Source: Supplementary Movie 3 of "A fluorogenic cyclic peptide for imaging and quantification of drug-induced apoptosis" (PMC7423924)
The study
The authors design small cyclic fluorescent peptides to mark cells undergoing apoptosis (programmed cell death), and test one of them, Apo-15, on cultured cells and in mice.

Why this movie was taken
It is part of the live-imaging tests of Apo-15. Neutrophils were isolated from the blood of healthy human volunteers and treated with R-roscovitine (20 µM), a kinase inhibitor used to induce apoptosis. Apo-15 (100 nM) was added just before filming and not washed out. Single panel, one channel: green is Apo-15, designed to become brighter on binding negatively charged lipids, such as phosphatidylserine, exposed on the outside of apoptotic cells. Spinning-disk confocal, living cells. Images are stated to be 1 s apart; the printed clock, read as min:s, runs from 00:00 to 16:38, although the paper gives 10 or 15 min. Many frames may be repeats. The scale bar is given as 10 µm in the movie description but 2 µm in the matching figure, so its size is uncertain.

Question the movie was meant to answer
What, if anything, changes over minutes in the shape, position and number of the Apo-15-stained structures in and around the cell?

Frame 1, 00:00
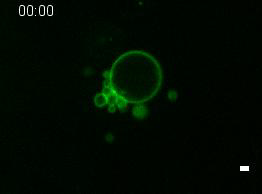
A human neutrophil dying by apoptosis is the system here. In a healthy neutrophil, flippases keep phosphatidylserine on the inner leaflet of the plasma membrane. Roscovitine, a CDK inhibitor, is known to lower the short-lived survival protein Mcl-1 in neutrophils, through blocked transcription, faster protein loss or both (PMC3815126). Caspases then inactivate flippases and activate the scramblase Xkr8, exposing phosphatidylserine as an "eat-me" signal for phagocytes, while ROCK1-driven actomyosin contraction produces blebs. The movie asks whether these membrane structures still form, move or detach over minutes.

This cell is already well into apoptosis, because Apo-15 outlines its whole circumference, showing that anionic lipid is exposed all round. Its interior stays dark, so the membrane probably still excludes the peptide, arguing against secondary necrosis. A faint, cell-sized round patch nearby has no bright rim; it may be a neighbour without exposed phosphatidylserine, or one out of focus. The outlined cell is smooth and round, without the ruffles of a crawling neutrophil, and would be about 11 µm across if the bar is 2 µm, whereas 10 µm would make it implausibly large.

Several vesicles, each with its own stained membrane, cluster on one side, and the signal is strongest where membranes abut. They are probably blebs or apoptotic bodies, though one plane cannot show whether they remain connected. Separate bodies nearby look filled, probably because the focal plane grazes their surfaces; their cell of origin is unknown.

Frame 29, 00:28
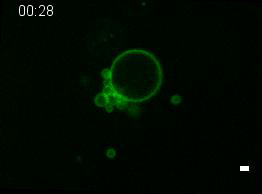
The free bodies are drifting in the medium while those clustered against the neutrophil stay put, which suggests the clustered ones are tethered or adherent. The body lying farthest below the cell dims, then sharpens into a ring as it moves about 3 µm away (taking the bar as 2 µm), mostly in the last 14 s. The body on the opposite side from the cluster also resolves into a ring and shifts about 1 µm. Brownian motion can carry a vesicle 2 µm wide this far, though flow may contribute; neither needs active motility.

These rings support the earlier reading that the bodies are hollow membrane vesicles grazed by the focal plane. The body just beneath the cell fades, and the uppermost clustered vesicle looks fuller, both probably through movement in depth rather than lipid loss or bleb growth.

No new bleb or detachment is evident. The neutrophil remains round with a dark interior, so the membrane apparently still excludes Apo-15.

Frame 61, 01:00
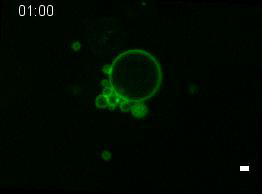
The vesicles against the neutrophil are being jostled but not lost, so they are probably held by a flexible neck or surface adhesion. The uppermost one slides about 1 µm along the plasma membrane, mostly in the first 12 s, then stays there, while its neighbours shift by less and come in and out of focus as separate rings. The earlier statement that clustered vesicles stay put was therefore too strong. The body beneath the cell repeatedly dims and brightens while staying beside it, which supports movement in depth over lipid loss or growth.

The free body below appears to travel about 4 µm farther away and then return most of the way, while the one opposite the cluster drifts outward. Reversal and differing directions favour Brownian motion over steady flow. Another body comes into focus well clear of the cell, so the extra body in view is not a witnessed release.

The neutrophil stays round and dark inside; no blebbing or rupture is evident.

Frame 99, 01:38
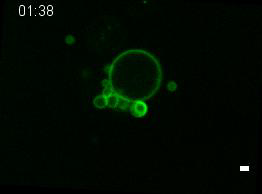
The dying neutrophil keeps its adherent vesicles, and the vesicle beneath it reveals more of its membrane structure. It looks filled and dims until about 01:24, then resolves by 01:38 into an intense ring inside a fainter halo, while holding its place against the cell. Movement in depth probably explains most of this. The inner ring could mean a smaller vesicle nested inside or overlapping it; stacked membranes would offer Apo-15 more anionic lipid, though fresh phosphatidylserine exposure cannot be excluded.

A small vesicle on the cluster's outer edge is visible until about 01:20, then lost, by defocus, detachment or fusion. The uppermost clustered vesicle shifts along the membrane, returns and fades, favouring a loose tether.

One free body approaches the side opposite the cluster without docking, mostly from 01:12 to 01:20. The lower one also moves inward, fading from focus. Several free bodies share a drift component, so weak flow may supplement Brownian motion more than I suggested earlier.

The neutrophil remains round and dark inside, with no sign of rupture.

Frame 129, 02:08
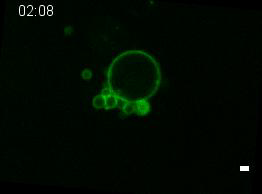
The neutrophil still shows no new budding; its existing vesicles are being rearranged. The vesicle beneath it loses its intense inner ring, mostly between 01:52 and 01:58, and looks filled and mottled by 02:08, while a neighbour resolves into a ring beside it. This reversal weakens the idea of fresh phosphatidylserine exposure and favours tilting or movement in depth of overlapping or nested membranes. The neighbour was probably already there, out of focus, rather than newly formed.

The free body opposite the cluster comes to the plasma membrane by 01:52, then fades to a faint haze at its edge. It may have brushed past or settled above or below the plane; stable docking is unproven. A small Apo-15 spot on the membrane nearby precedes this contact, so contact did not create it.

The two uppermost clustered vesicles fade in turn, through defocus or detachment. Another free body sharpens into a ring near that side, but it was already separate, so it is not a witnessed release. The cell remains round and dark inside.

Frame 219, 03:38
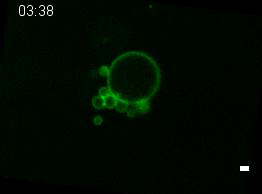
The neutrophil gains a visible vesicle, about 2 µm wide, on the membrane above its main cluster, the first candidate for a new bleb in this movie. It shows as a faint bulge at 03:08, is distinct by 03:24 and persists at 03:38. Blebs in other cells can inflate this quickly, but Apo-15 haze was already present here at 02:08 and 02:24, so an existing vesicle swinging into focus is likelier, perhaps one of the uppermost clustered vesicles that faded earlier. Docking of the nearby free body is less likely, since a faint body remains outside it.

The vesicle beneath the cell regains a ring by 02:38, then looks filled and dims, again fitting movement in depth. Neighbouring vesicles come in and out of focus without leaving, consistent with tethering. A free body below the cluster appears, fades and reappears, so release is not shown.

A small Apo-15 spot on the opposite membrane recurs from 02:38 to 03:24, possibly a fold or tiny adherent vesicle. The cell remains round and dark inside.

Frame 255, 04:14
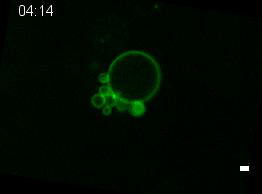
The dying neutrophil may be regaining a vesicle rather than shedding one. The free body below the cluster drifts outward until about 03:50, turns back and, in the last 6 s, moves about 1.6 µm to appear as a small ring touching the cluster's outer edge. Brownian motion could bring it there; lasting adhesion is unproven. It may be the small vesicle lost from that edge at 01:20, but I cannot establish identity.

The candidate bleb dims at 03:56, returns, and slides about 1.5 µm toward the cluster as a ring without enlarging. This further favours an existing, loosely held vesicle over a new bleb.

The vesicle beneath the cell becomes brighter and more evenly filled by 03:50 and stays so, while its small neighbour fades from view. Overlap or a grazing focal plane could explain this, but its sustained, broad filling also allows Apo-15 entry and binding to internal membranes; fusion is unproven. The neutrophil's own interior remains dark.

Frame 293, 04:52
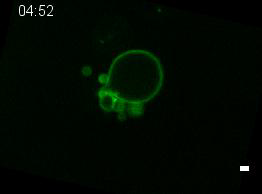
Two neighbouring vesicles in the cluster merge, the first convincing membrane remodelling event in this movie. They abut as separate rings, with a bright shared wall, until 04:38. By 04:40 the wall is gone and one outline encloses an elongated body, which rounds into a single larger ring by 04:48. Membrane tension would drive such rounding once their contents connect. The ring measures about 3.1 µm between membrane midlines, replacing rings of 2.4 and 2.7 µm, close to the 3.2 µm that pooled volumes predict. This could be true fusion or the widening of a narrow neck between lobes already connected; overlap in depth explains it poorly.

From 04:48 to 04:52 the neutrophil itself becomes teardrop-shaped, and its cross-section grows by about 7%. Its outline reaches over the place of a third vesicle, about 2.4 µm wide, whose ring and cell-facing wall fade over the same seconds. The vesicle has probably opened into the cell, although it could instead have swung out of the plane while pulling on the membrane.

The small vesicle at the cluster's edge fades by 04:20, so its adhesion is not shown to last; a similar ring appears beneath the cluster at 04:40. The neutrophil's interior stays dark, with no sign of rupture.

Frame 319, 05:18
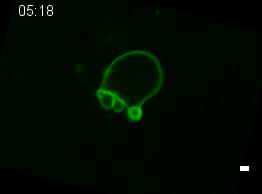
The neutrophil's plasma membrane is being drawn out toward its attached vesicles, so the change of outline at 04:52 was not just motion distortion. The flank near the cluster stays straight, and from about 05:04 the underside progressively tapers toward the vesicle beneath the cell. By 05:18 the membrane meets that vesicle with an inward-curving flank, as a soft membrane does under localized tension. A taut sphere has no spare membrane for this, but a small vesicle opening into the cell would add much membrane and little volume, leaving slack. A weakened cortex would help; what pulls is not visible. The vesicle shifts outward by only about 1 µm, and its ring still separates it from the cell, so neither a new bleb nor fusion is shown there.

The vesicle resolves from filled to a bright ring with a small inner spot, which weakens the idea of sustained Apo-15 entry. This sharpening coincides with the taper, and the upper attached vesicle and a free body fade, so tilting or a depth change may exaggerate the shape.

Two abutting rings are again clear in the cluster. The second is the dim neighbour that already lay between the merging pair and the lower vesicle, now in focus, so the merger at 04:40 still stands. The cell interior stays dark.

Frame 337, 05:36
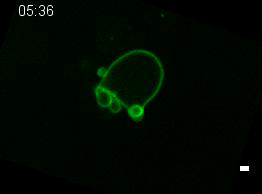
The neutrophil broadens its drawn-out shape, so the deformation begun at 04:52 is sustained and still growing rather than a passing jostle. Its cross-section rises from about 115 to 125 µm² in 18 s. The membrane stays flattened along the cluster and tapered toward the vesicle beneath the cell, although the inward curve of that flank relaxes into a nearly straight line. Membrane spanning two attachment sites would look like this if the cortex beneath it no longer restored roundness. So fast a gain is more likely flattening or tilting of a slack cell than swelling, and what supplies the tension remains unseen.

The attached vesicle above the cluster re-emerges from a faint bulge, mostly between 05:24 and 05:32, at about its former width of 2 µm. This supports an existing vesicle returning to focus over a new bleb. The taper persists as it returns, so a depth change alone explains the cell's shape less well.

The lower vesicle again shows an intense ring with a fainter cap beyond it, consistent with overlapping or nested membranes. The two cluster rings stay separate throughout, so no further merging occurs here. The cell interior remains dark, without evident rupture.

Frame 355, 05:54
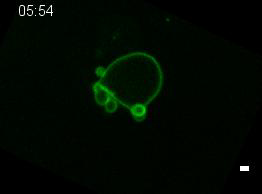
The dying neutrophil's membrane is spreading into a broader-based dome between its attached vesicles, so the deformation is still developing. The nearly straight membrane between the cluster and the vesicle beneath the cell lengthens by roughly 1 µm, mainly after 05:44, while the cell becomes slightly shallower and flatter above the cluster. Tension along that span, acting on a weakened cortex, could do this, but cell tilt could contribute.

The vesicle above the cluster fades from 05:40 to 05:44, then returns, again fitting movement in depth rather than repeated budding. The smaller cluster vesicle becomes a more complete ring beside the larger, merged one, and the wall between them stays intact, so they are not merging. The lower vesicle keeps its bright ring and fainter cap, favouring a stable overlapping or nested pair.

The whole imaged field has rotated by about 10° since 05:00, suggesting alignment to the changing cell, so drift I attributed to flow may include correction for cell motion. The cell interior stays dark, with no rupture evident.

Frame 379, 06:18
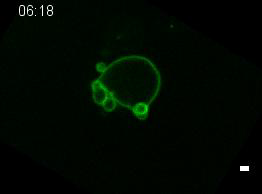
The dying neutrophil keeps flattening, but the membrane between its attachments now bows gently outward instead of running nearly straight. The dome becomes about 1 µm shallower, mainly from around 06:02, while the distance between the cluster's upper end and the vesicle beneath the cell grows by only about 0.5 µm. A membrane pulled ever tighter should straighten, so this weakens my idea of tension along that span. Gradual settling or tilting of a soft cell, with internal pressure pushing out an unsupported membrane, fits better. One plane cannot separate shrinkage from a changed cross-section.

The vesicle above the cluster slides about 1 µm away from it along the membrane, mostly by 05:58, without growing, again consistent with loose attachment. The two cluster rings remain distinct. The lower vesicle's ring narrows around 06:06, then reopens beside its fainter cap, as expected for overlapping or nested membranes moving in depth.

No budding, detachment or fusion is evident, and the cell's dark interior suggests that it still excludes Apo-15.

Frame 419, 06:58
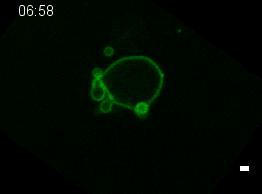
The dying neutrophil's soft surface is becoming angular where vesicles attach. By 06:58 its membrane bends sharply at the smaller cluster vesicle and runs nearly straight from there to the vesicle beneath the cell, so the outward bow at 06:18 has gone. Tension between attachment points therefore regains some support, although tilt remains possible because cell size barely changes. A milder corner on the opposite flank carries a small Apo-15 spot at 06:58, perhaps a membrane fold or tiny adherent vesicle.

The vesicle above the cluster slides back about 1 µm, mostly between 06:32 and 06:38, and then stays against the cluster's upper end. This reversal fits a mobile attachment, and its separate outline gives no evidence of fusion.

A vesicle about 2 µm wide appears above the cell at 06:52 and resolves into a ring by 06:58. Faint haze there beforehand suggests a free body entering focus rather than being released. The vesicle beneath the cell fills, then recovers its ring, again arguing against lasting Apo-15 entry. The cell interior stays dark.

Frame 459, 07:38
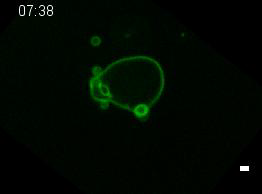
The smaller cluster vesicle opens into the dying neutrophil, the clearest coalescence with the cell itself in this movie. Its ring, about 2.3 µm wide, stays sharp and walled off until 07:00. By 07:02 that wall and the ring are gone, and by 07:04 the cell's underside runs where the vesicle's outer edge lay. The cross-section rises by roughly 12%, while the other vesicles stay sharp, so defocus explains this poorly. Fusion, or the widening of an existing neck, would look the same. The small filled body left below was already beside the ring, so it is not a remnant.

The membranes left between the cell and the large vesicle separate into a loop by 07:04, widening to an oval about 2 by 3 µm by 07:38. From 07:26 to 07:34 the large vesicle's outer wall also runs into the cell's underside, which suggests a second opening at its rim. In yeast vacuoles, rim fusion cuts the contact membranes free as an internal fragment (PMC6299085); something similar could trap medium in this loop, though a rotating fold remains possible.

The opposite flank's corner and Apo-15 spot vanish by 07:04. The body above drifts about 4 µm away, confirming that it is free, and the lower vesicle keeps its bright ring. The cell interior stays dark.

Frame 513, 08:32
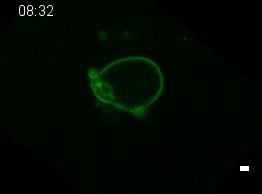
The membrane compartment at the neutrophil's vesicle junction keeps opening, apparently at the expense of the space around it. Its loop grows from about 2 by 3 to 3 by 3.5 µm by 08:32, pushing toward the cell interior, while the large vesicle's outer membrane draws in to leave only a narrow crescent. If that vesicle has opened into the cell, its contents could be draining from the crescent while a medium-filled pocket of trapped contact membrane rounds up; turning of nested membranes could look alike. Because the cell interior stays dark, the loop's Apo-15 staining suggests a surface reached from the medium, favouring such a pocket or a fold over an internal organelle.

The small vesicle beneath the cluster sharpens into a ring by 07:48. A similar small body then lies about 2 µm farther along the underside at 08:26, so it may be sliding while loosely adherent, before fading by 08:32.

The lower attached vesicle fills, regains its ring by 08:24, then abruptly dims as the adjoining taper rounds out. Their coincidence favours tilt or focus change, though released tension is possible.

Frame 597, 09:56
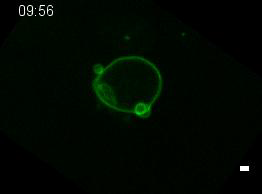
The neutrophil and its large vesicle settle into one smooth outline. The shallow notch that remained between them smooths progressively after 09:00, and by 09:56 the vesicle's outer wall continues directly into the cell's convex underside. The inner loop, instead of opening further, narrows into a hazy, flattened patch against that wall. Membrane tension would smooth the outline this way after the vesicle opened into the cell, leaving the old contact membranes as a collapsing pocket. Because the smaller vesicle was seen to open first, coalescence is now the likelier reading, although a vesicle rotating over or under the cell could look similar.

A small vesicle appears against the underside by 09:14, is a separate ring about 1 µm away by 09:28, then moves off and fades. This is the best candidate yet for detachment, though it may be the loosely adherent body seen earlier, or a free body brushing past.

The lower vesicle recovers its ring and cap by 09:00, so its dimming at 08:32 was defocus. The later rounding occurs while it stays sharp, so defocus alone cannot explain that. The cell interior stays dark.

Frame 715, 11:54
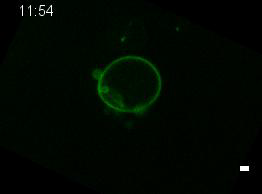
The neutrophil is rounding up, as a membrane under tension would if the large vesicle had joined it. The pointed end beside the old cluster blunts gradually and is essentially gone by 11:24, leaving a smooth oval about 13.4 by 11.8 µm that then holds. The cross-section falls meanwhile from about 131 to 123 µm², so the cell is not swelling. The shared contour has now lasted two minutes without the notch returning, which strengthens coalescence, though tilt remains possible.

The hazy membrane patch persists but fades. At its upper end a ring under 2 µm wide emerges by 11:34 and is clear by 11:54. Leftover contact membrane may be curling into a vesicle, or a small vesicle may lie over or under the cell.

The lower vesicle keeps its bright ring until 11:16, fills, and by 11:54 is only haze, while the upper one fades by 10:56 and returns as the lower disappears. This suggests the cell turned or shifted in depth, so the lower vesicle's detachment is unproven. The outline had already become oval before the lower vesicle vanished.

A free body sharpens beneath the cell at 10:28, already separate. The cell interior stays dark, without evident rupture.

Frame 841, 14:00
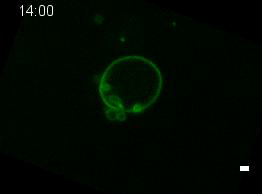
The neutrophil keeps its smooth oval outline while vesicles regroup along its surface, so the earlier rounding looks real. The lower vesicle, only haze at 11:54, is bright again by 12:16 yet the taper does not return. This argues against its detachment and weakens turning as the explanation for rounding. It first straddles the membrane, then by 13:18 lies just inside the cell's outline as a small bright ring, either pressed into a membrane pocket or lying over or under the cell.

Two vesicles about 2.5 and 1.8 µm wide come into focus beneath the old cluster by 13:10. Between 13:40 and 14:00 the smaller swings around its partner to touch the cell, as adhering, loosely tethered vesicles would. Budding was not seen. The vesicle attached above the old cluster fades after 13:18, returns briefly at 13:48 and is only haze by 14:00, probably moving out of the plane.

The internal patch opens into an oval by 14:00, and the small ring above it persists. This favours a closed pocket, as trapped contact membranes might form, over a permanently collapsed partition. The remaining interior still appears to exclude Apo-15.

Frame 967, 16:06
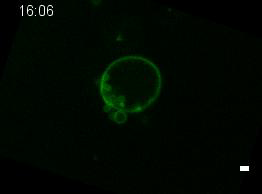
The neutrophil stays rounded while the membranes inside its outline, beside the old cluster, break up into smaller compartments. The oval patch is still one loop with a bright fold at 14:42, fills by 15:04, and resolves into several small round profiles between 15:24 and 16:06. A second profile emerges gradually above the small ring on the nearby wall, close to where the outer attached vesicle had faded, so that vesicle may have rolled over or under the edge. Trapped or infolded membrane could be vesiculating, but several adherent vesicles lying over or under the cell would look alike. All lie along the membrane and the remaining interior is dark, so general Apo-15 entry is unlikely.

Outside, the smaller of the paired vesicles swings outward by 14:42, passes over its partner and is again beside it by 15:38, so the pair holds together. A third vesicle, present as haze by 14:48, sharpens into a separate ring at 15:04, touches the membrane under the lower spot at about 15:12, backs away by 15:20 and returns as a ring at 15:50. It comes and goes like a free or loosely tethered body, and release from this cell is not shown.

The lower vesicle dims, brightens and shrinks to a spot, consistent with movement in depth.

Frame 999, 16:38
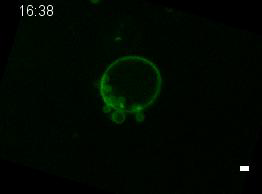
The neutrophil ends the movie with vesicles still shifting around an apparently intact plasma membrane. A ring about 1.8 µm wide touches its underside by 16:38, but this is probably not a new bleb. A faint separate body is there at 16:20, before the lower membrane spot brightens and broadens at 16:28 to 16:32. The third vesicle that touched this spot at 15:12 and backed away fits best, returning for a second contact; overlapping membranes would explain the brief brightening. Repeated return to one place suggests a tether or a sticky site, neither of which is visible.

The smaller of the paired vesicles is clear beside its partner at 16:16 and 16:24, then fades by 16:28, most simply by leaving focus, as it has done before. Neither vesicle can be called released.

The membrane profiles inside the outline persist without spreading inward, and the dark remainder still argues against rupture or general Apo-15 entry. Overall, the movie supports vesicles rearranging and some coalescing with each other and with the cell, rather than continuing bleb formation; release remains unproven.

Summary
Roscovitine is known to deplete Mcl-1 in neutrophils; caspases then disable flippases and activate scrambling, exposing phosphatidylserine. Apo-15 already outlines this cell at 00:00, and its rim never brightens afterwards but fades by roughly a fifth to a quarter, probably through bleaching, so induction and exposure precede the movie. The interior stays dark, suggesting a membrane that still excludes the peptide.

For nearly five minutes the cell stays round while attached vesicles are jostled and free bodies drift. Vesicles then coalesce. Two in the cluster merge at 04:40; a third probably opens into the cell by 04:52; the smaller cluster vesicle clearly loses its wall and joins the cell's outline at 07:00 to 07:04; the large one appears to follow from 07:26, sharing a smooth outline by 09:56. True fusion and the widening of existing necks cannot be told apart. The cell turns from round to drawn-out between its vesicles, then by 11:24 settles into a smooth oval. The movie therefore shows late membrane coalescence more clearly than active blebbing.

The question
The movie answers this partly. Shape changes clearly: the cell is round until about 04:46, drawn out at 05:54, egg-shaped with an inner loop at 08:32, and a smooth oval with an aspect ratio of about 0.9 at 16:38. Position also changes: vesicles move along the membrane and, by 16:38, stained profiles lie inside the outline where the outer cluster had been. The number visible outside falls from a crowded cluster at 00:00 to about three vesicles at 16:38; coalescence accounts for some of this, defocus or overlap for an unknown share. No new bleb or release is convincingly shown. The best detachment candidate, at 09:28, may be a body that had only adhered, and the ring at 15:04 is a third vesicle that touches the cell and backs away. A single plane prevents a true count.

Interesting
The neutrophil's cross-section is about a fifth larger at 16:38 than at 00:00, but the gain comes mainly in fast rises, at 04:48 to 05:40 and around 07:02, and the area falls by about a tenth after 10:00. That argues against steady swelling before secondary necrosis. Four vesicles of the sizes seen would add only about 4% to a sphere's volume but about 20% to its membrane. Coalescence could therefore make a taut sphere slack enough to flatten and deform. Confidence is moderate for the timing, low for the cause; z-stacks with a membrane-impermeant DNA dye would test it.

Outer vesicles give way to stained compartments inside the outline (07:04 to 16:38). Openings at the rim of a contact may trap its membranes as an internal pocket, as in yeast vacuole fusion (PMC6299085), but folds or vesicles lying over or under the cell would look alike. I am confident of the change, but not its mechanism. Fast volumetric imaging, a cytosolic dye to report content mixing, and a late pulse of a second impermeant probe to report outside access would separate these.

The smooth cell deforms between attachments and then rounds up, suggesting a weak cortex under changing membrane tension. Confidence is moderate. Actin imaging, a tension probe, and ROCK or myosin inhibition would test it.

